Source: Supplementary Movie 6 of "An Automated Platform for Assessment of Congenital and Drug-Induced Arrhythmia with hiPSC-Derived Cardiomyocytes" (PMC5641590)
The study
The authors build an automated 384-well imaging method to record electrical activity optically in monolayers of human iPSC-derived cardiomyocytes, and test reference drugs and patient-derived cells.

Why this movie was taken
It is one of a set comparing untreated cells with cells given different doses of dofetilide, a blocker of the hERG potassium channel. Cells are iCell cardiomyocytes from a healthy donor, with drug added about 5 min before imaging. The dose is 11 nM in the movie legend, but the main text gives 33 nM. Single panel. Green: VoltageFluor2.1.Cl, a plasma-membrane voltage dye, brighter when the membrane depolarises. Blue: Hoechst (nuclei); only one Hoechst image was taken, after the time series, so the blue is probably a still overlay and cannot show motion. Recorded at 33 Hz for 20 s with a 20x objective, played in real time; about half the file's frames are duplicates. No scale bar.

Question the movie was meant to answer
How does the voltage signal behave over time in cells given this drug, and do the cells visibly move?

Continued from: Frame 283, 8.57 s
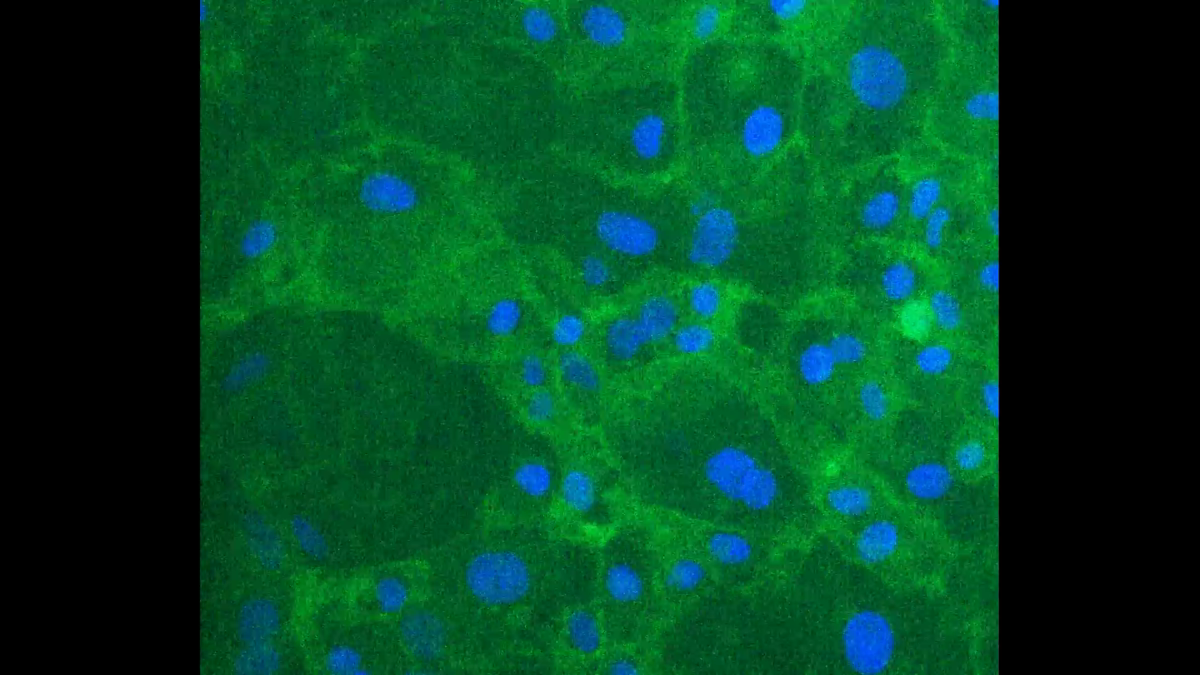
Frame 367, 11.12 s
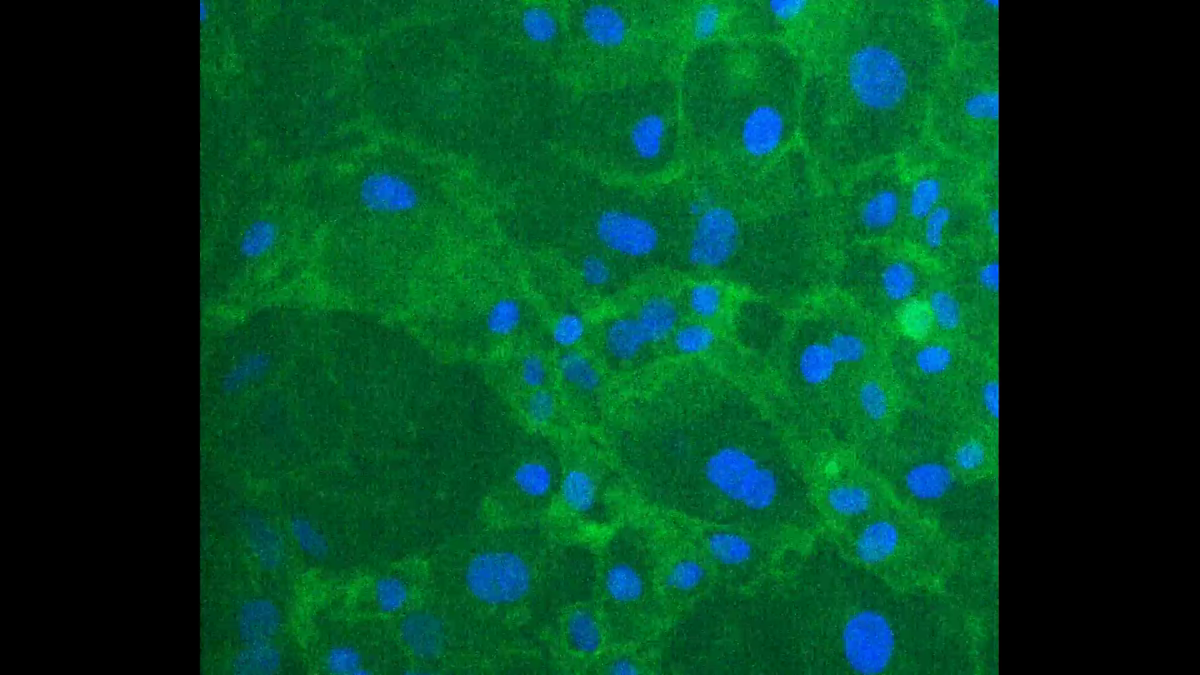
The sheet continues to beat with unstable repolarisation, but now with one afterdepolarisation per beat instead of two. A small shared peak at 8.81 s, nearly 3% high, follows the 8.15 s upstroke, and VoltageFluor then sinks to a low at 9.54 s. A full action potential follows at 9.73 s, rising nearly 6%, with a second peak at 10.40 s and another low by about 11.0 s.

The shorter sequence brings the next upstroke sooner, after about 1.6 s instead of 2.1-2.3 s. This suggests that cycle length depends on how many times repolarisation is interrupted before the pacemaker depolarisation can begin. Small differences in calcium or potassium channel recovery could decide whether another oscillation develops, though neither is measured here.

At 11.12 s the dye is rising slightly, perhaps starting another beat. Sharp and diffuse views of the small membrane spot do not follow the voltage, so they do not support contraction. Any displacement beside the large pale cell remains very small.

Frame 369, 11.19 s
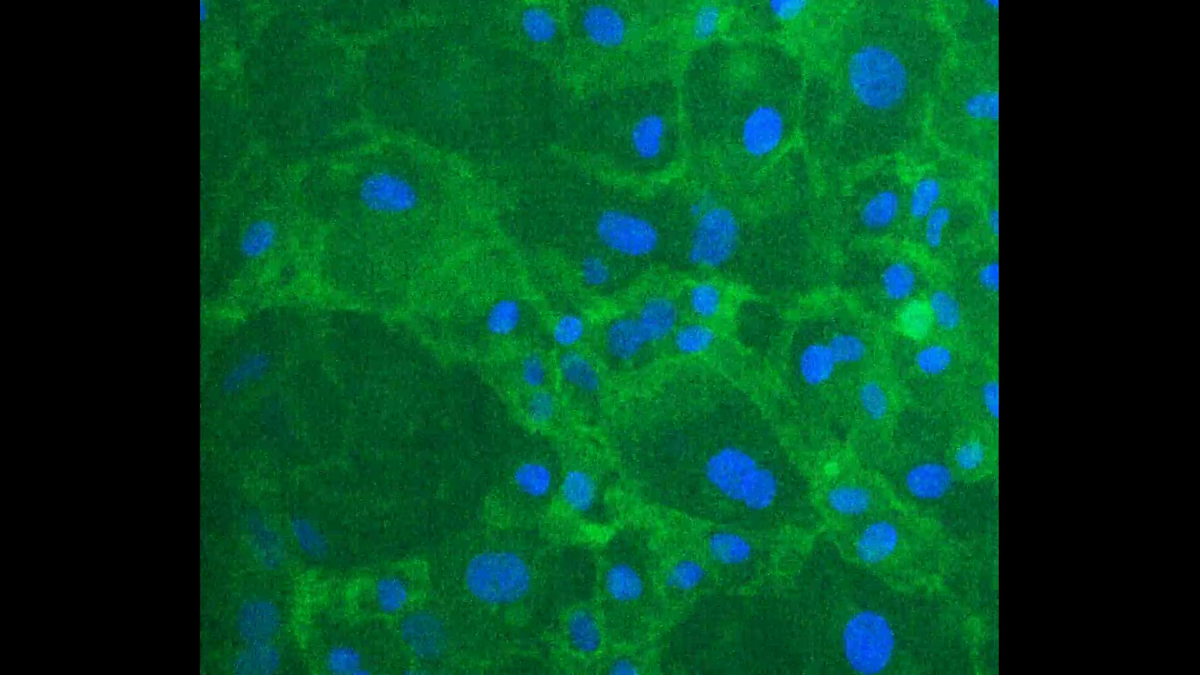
The sheet fires an action potential. VoltageFluor rises by about 4% between 11.12 and 11.19 s in borders and thick areas across the coupled cells, after edging upward just before. Sodium and calcium channels can depolarise the membranes this fast, and the still nuclei do not brighten with the dye. The video refresh came slightly earlier, so it may add sharpness but does not explain the step.

This is about 1.5 s after the upstroke at 9.73 s, nearly the same spacing as the previous cycle and shorter than the earlier ones. The cells were low for only a few tenths of a second before firing again.

The large rounded cell, the paired-nuclei cell and the bright membrane spot stay in place. Contraction develops after calcium entry, so an interval this short ends too soon to show it.

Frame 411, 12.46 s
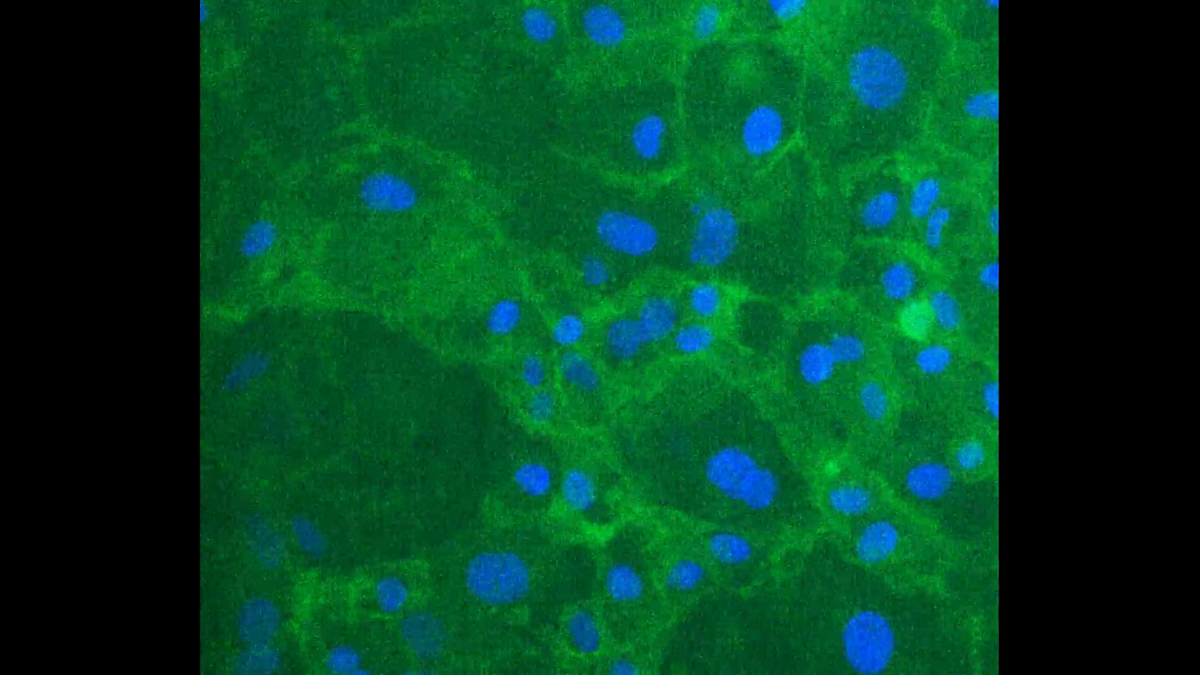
The sheet repolarises from its beat and then produces the largest afterdepolarisation so far. VoltageFluor peaks at 11.25 s, falls to near its pre-beat level by about 11.8 s, and rises again by almost 4% at 11.91 s, more than two thirds the height of the main upstroke. It then falls steadily to a lower level by 12.46 s. What could look in a few views like one depolarisation lasting a second is two separate peaks.

The second peak comes about 0.7 s after the first, like earlier ones, and all parts of the field share it. Because the membrane had repolarised further beforehand, more sodium or calcium channels may have recovered, making the second response larger. At this size, an early afterdepolarisation and a weak extra beat are hard to tell apart. A video refresh coincides with it, but the rise persists for several exposures and the nuclei do not brighten with it.

Shape changes at the dim gap and membrane spot do not track the two peaks, so contraction is not shown there.

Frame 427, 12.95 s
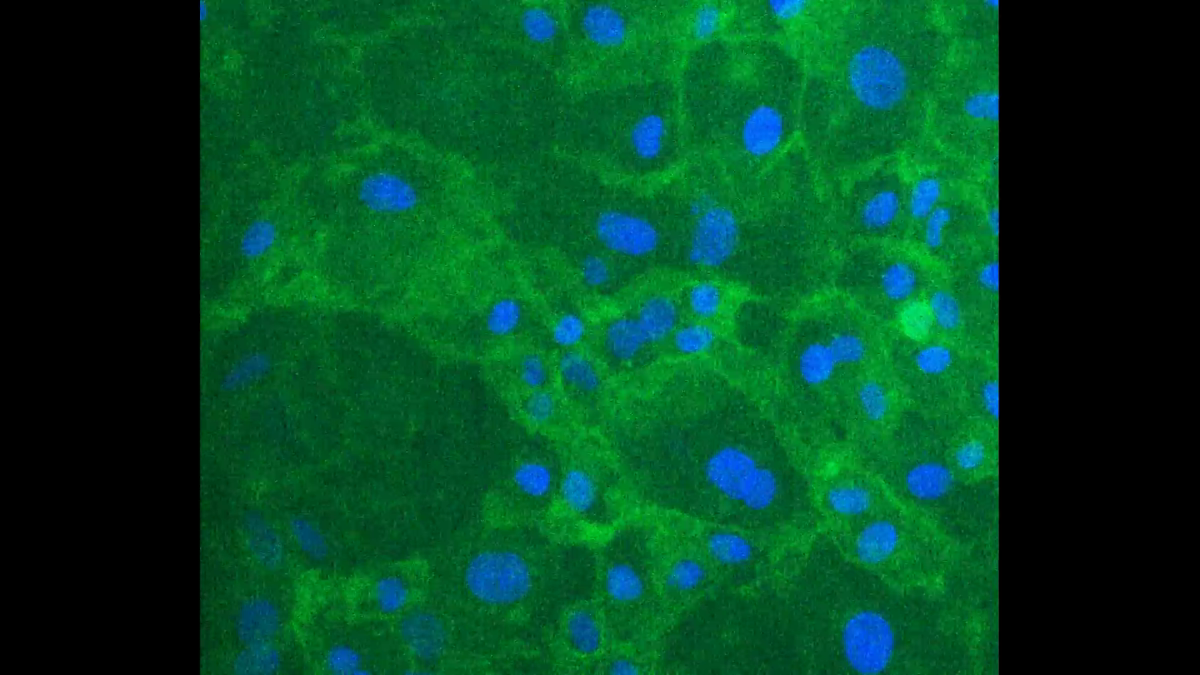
The sheet rests and then begins a new action potential at the end of this interval. VoltageFluor continues down to about 12.7 s, the lowest level so far, then stays almost flat through 12.89 s. A little of the gradual lowering across the movie may be bleaching. The low phase shows that repolarisation after the double-peaked beat has finished as far as this sheet manages.

Between 12.89 and 12.95 s the dye rises by about 4% along borders and in thick areas, after the video refresh near 12.8 s. A shared step within one interval between views fits sodium and calcium current spreading through the coupled cells. It comes about 1.75 s after the previous main upstroke. The deeper and longer rest probably let more sodium and calcium channels recover, so a full-sized peak would be expected.

The upstroke has only just begun, so any contraction it causes would still be developing, and a change in the membrane spot in one view cannot show it.

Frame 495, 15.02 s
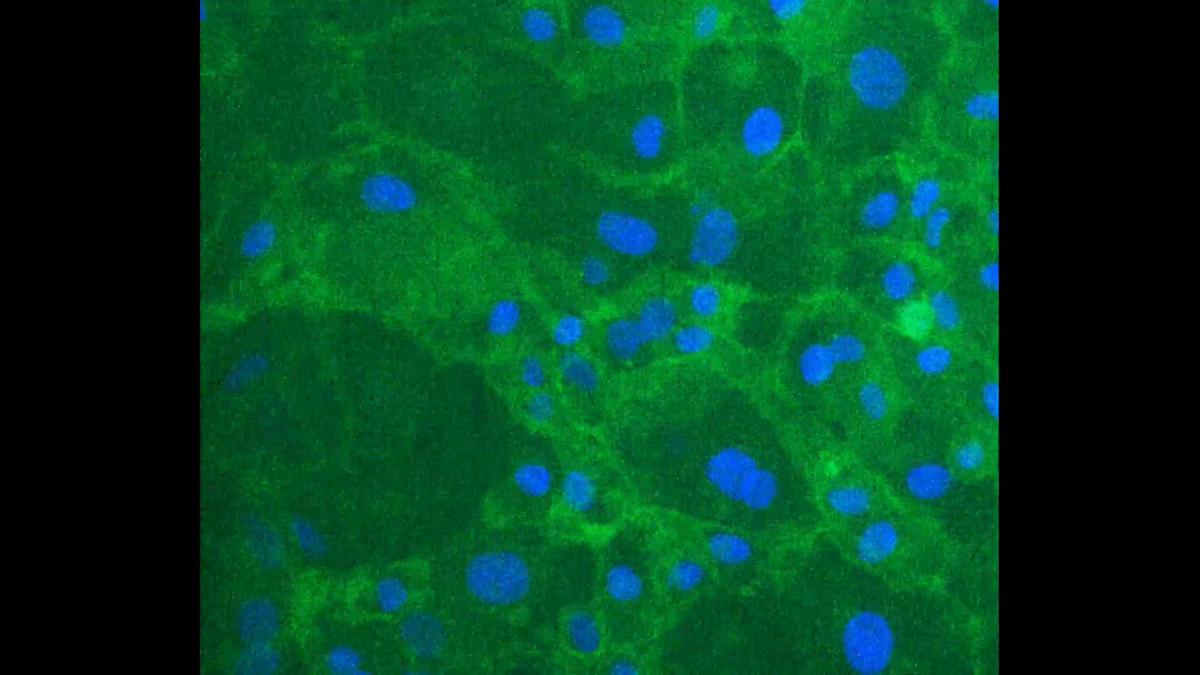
The sheet reaches the peak of its new beat at 13.01 s and then struggles to repolarise for about 1.5 s. The upstroke is nearly 7% high, as large as any before it, as expected after a deep rest. VoltageFluor falls to a slow shoulder by about 13.4 s, then makes two small shared rises, peaking at 13.68 and 14.22 s. Only after the second does it sink to its low at 14.7-14.9 s.

This is the pattern of the first beats: a triangular action potential with two probable early afterdepolarisations, the second slightly larger. The cells have returned to it after a run of beats with a single one. At 15.02 s the dye is rising slightly, about 2.1 s after the last upstroke, so another beat may be starting late. The added afterdepolarisation probably explains the delay.

The bright strand beside the large pale cell appears to shift clearly at 13.0-13.2 s, by about 2-3% of a nuclear diameter, then returns. Movement is thus tied to the main upstroke and early fall, and no comparable shift follows the two small peaks.

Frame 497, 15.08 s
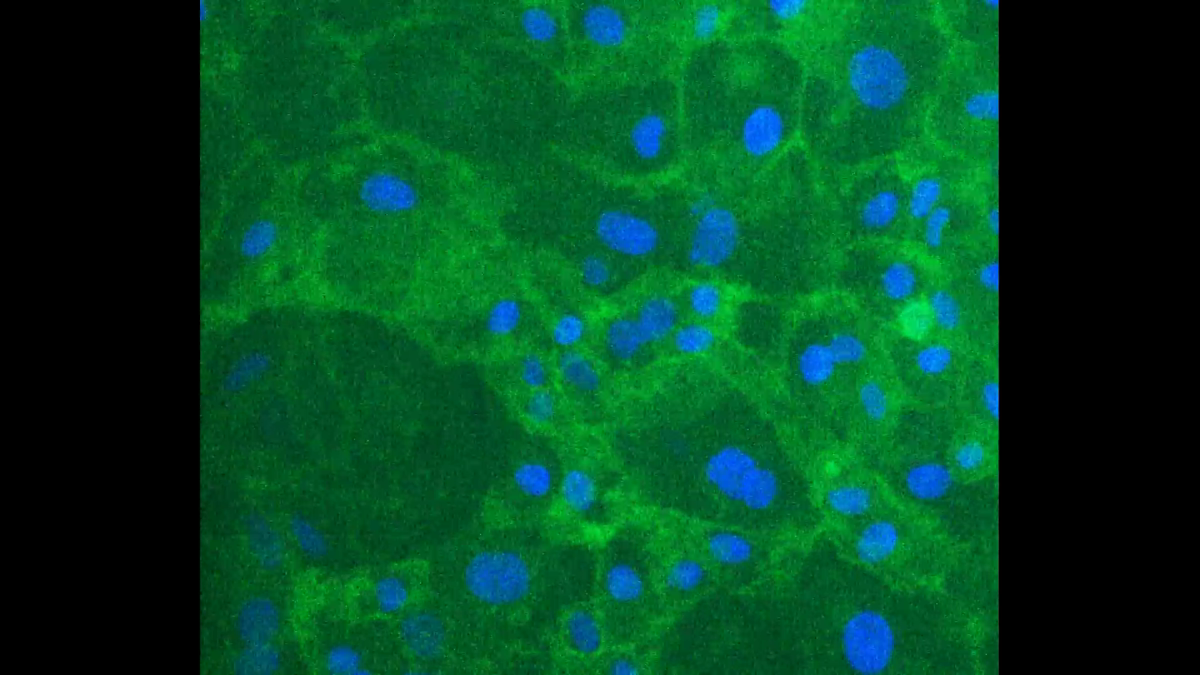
The sheet fires an action potential. VoltageFluor brightens by nearly 5% between 15.02 and 15.08 s, along borders and across thick areas throughout the coupled cells, while thin, spread areas change little. A fractional rise in membrane dye should look like that, and a step within 0.06 s is fast enough for sodium and calcium current. It falls about midway between video refreshes, so that cycle does not explain it.

This upstroke follows the last by about 2.1 s, the longer spacing seen when a beat carried two afterdepolarisations. The dye had been at its low only since about 14.7 s, so most of the cycle was spent repolarising.

No shift can be credited to contraction yet: the interval is too short for calcium to activate much shortening, and the dim gap keeps its position.

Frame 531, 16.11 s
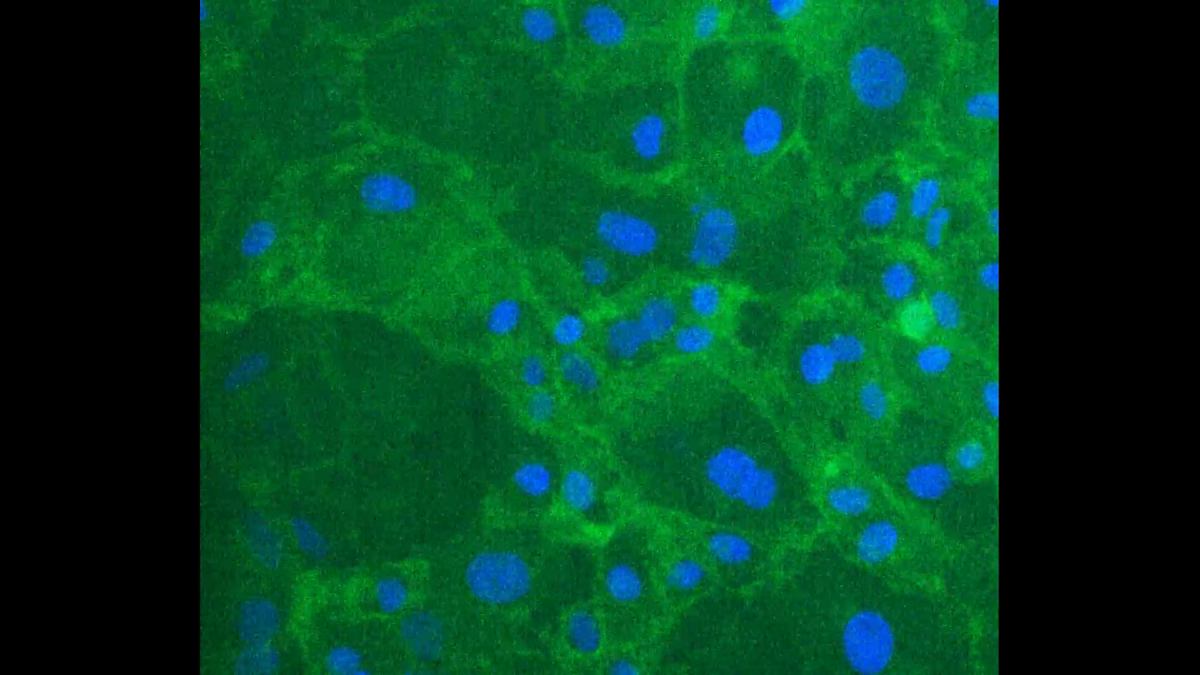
The sheet repolarises in two stages, interrupted by one probable early afterdepolarisation. VoltageFluor falls directly from its peak near 15.1 s, with no flat plateau, and is almost back to its pre-beat level at 15.56 s. It then rises by about 3% to a second peak at 15.81 s throughout the field and declines again by 16.11 s. Viewed sparsely, the two peaks can pass for one long plateau.

From upstroke to final recovery the sequence lasts about 1 s, against about 0.6 s in untreated cells of the same set. Blocked IKr is the likely cause: repolarisation slows late, and inward current, probably through L-type calcium channels, reverses it once before outward current prevails. The compact bright body brightens and dims with its surroundings, so it may collect light from neighbouring membranes as well as its own.

The strand beside the large pale cell appears to shift slightly at about 15.2 s and returns before the second peak. The dim gap beside the central nuclear cluster gives no reliable sign of shortening.

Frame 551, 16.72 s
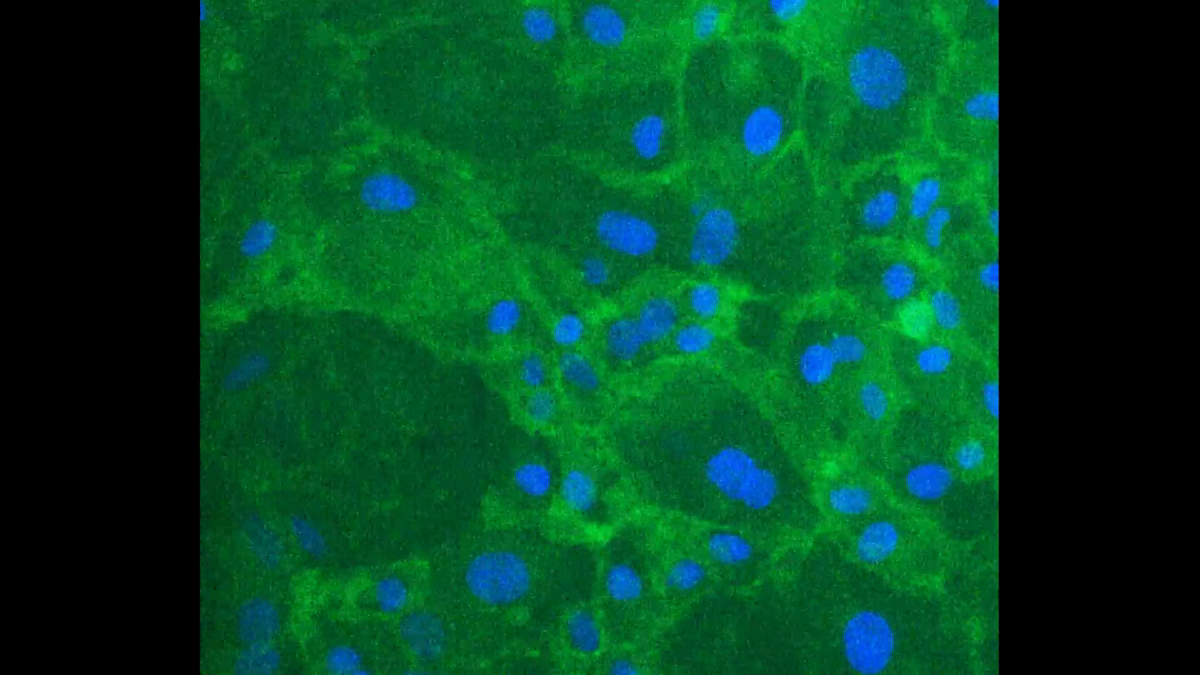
The sheet reaches the end of its repolarisation, rests briefly and fires another action potential. VoltageFluor keeps falling after 16.11 s to a low at 16.47 s, then drifts slightly upward through 16.66 s, as slow diastolic depolarisation might. By 16.72 s it has risen by about 4% along borders and across thick areas throughout the coupled cells, while thin, spread areas stay dim. The step falls midway between video refreshes.

This upstroke comes about 1.65 s after the last. The preceding beat had one afterdepolarisation, and the shorter spacing again goes with that: one interruption gives cycles of about 1.5-1.75 s, two give 2.1-2.3 s. Irregular beating here therefore seems to come mainly from uneven repolarisation, which slowed IKr would favour, without needing an unsteady pacemaker.

The upstroke has barely begun, so contraction cannot be judged. The shapes of the dim gap and membrane spot do not follow voltage reliably enough to show it.

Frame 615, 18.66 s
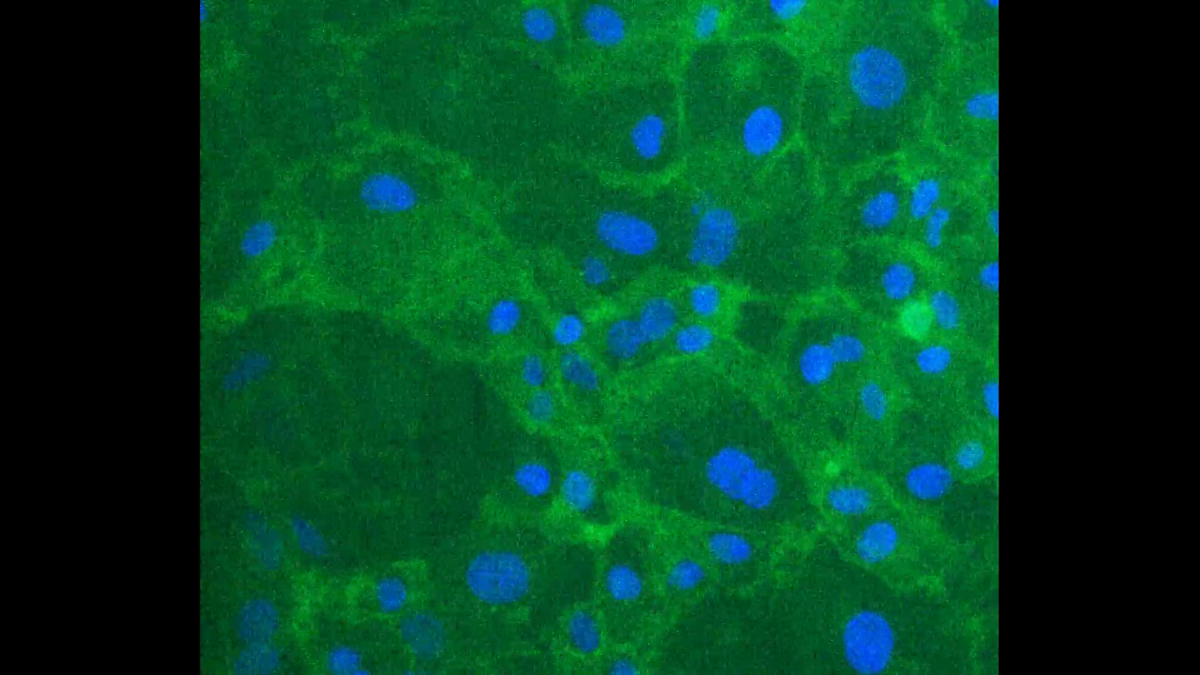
The sheet peaks at 16.78 s and then repolarises only after two probable early afterdepolarisations. VoltageFluor drops to a dip by 17.20 s, rises to a small peak at 17.45 s, dips again, and makes a larger one of about 3% at 18.05 s before sinking to a low by 18.66 s. All parts of the field share both rises, so the coupled cells are oscillating together.

The beat takes about 1.6 s to recover, the longest so far, and more than twice the 0.6 s of untreated cells in this set. The second peak is again the larger, perhaps because each dip lets more calcium channels recover, though the dye cannot show this. By the end no next upstroke has come, nearly 2 s after the last, as expected when two interruptions delay the return to rest.

The strand beside the large pale cell appears to shift at about 16.85-17.0 s and then returns. No similar movement accompanies the later peaks, and the rounding of the dim gap is not a dependable sign of relaxation.

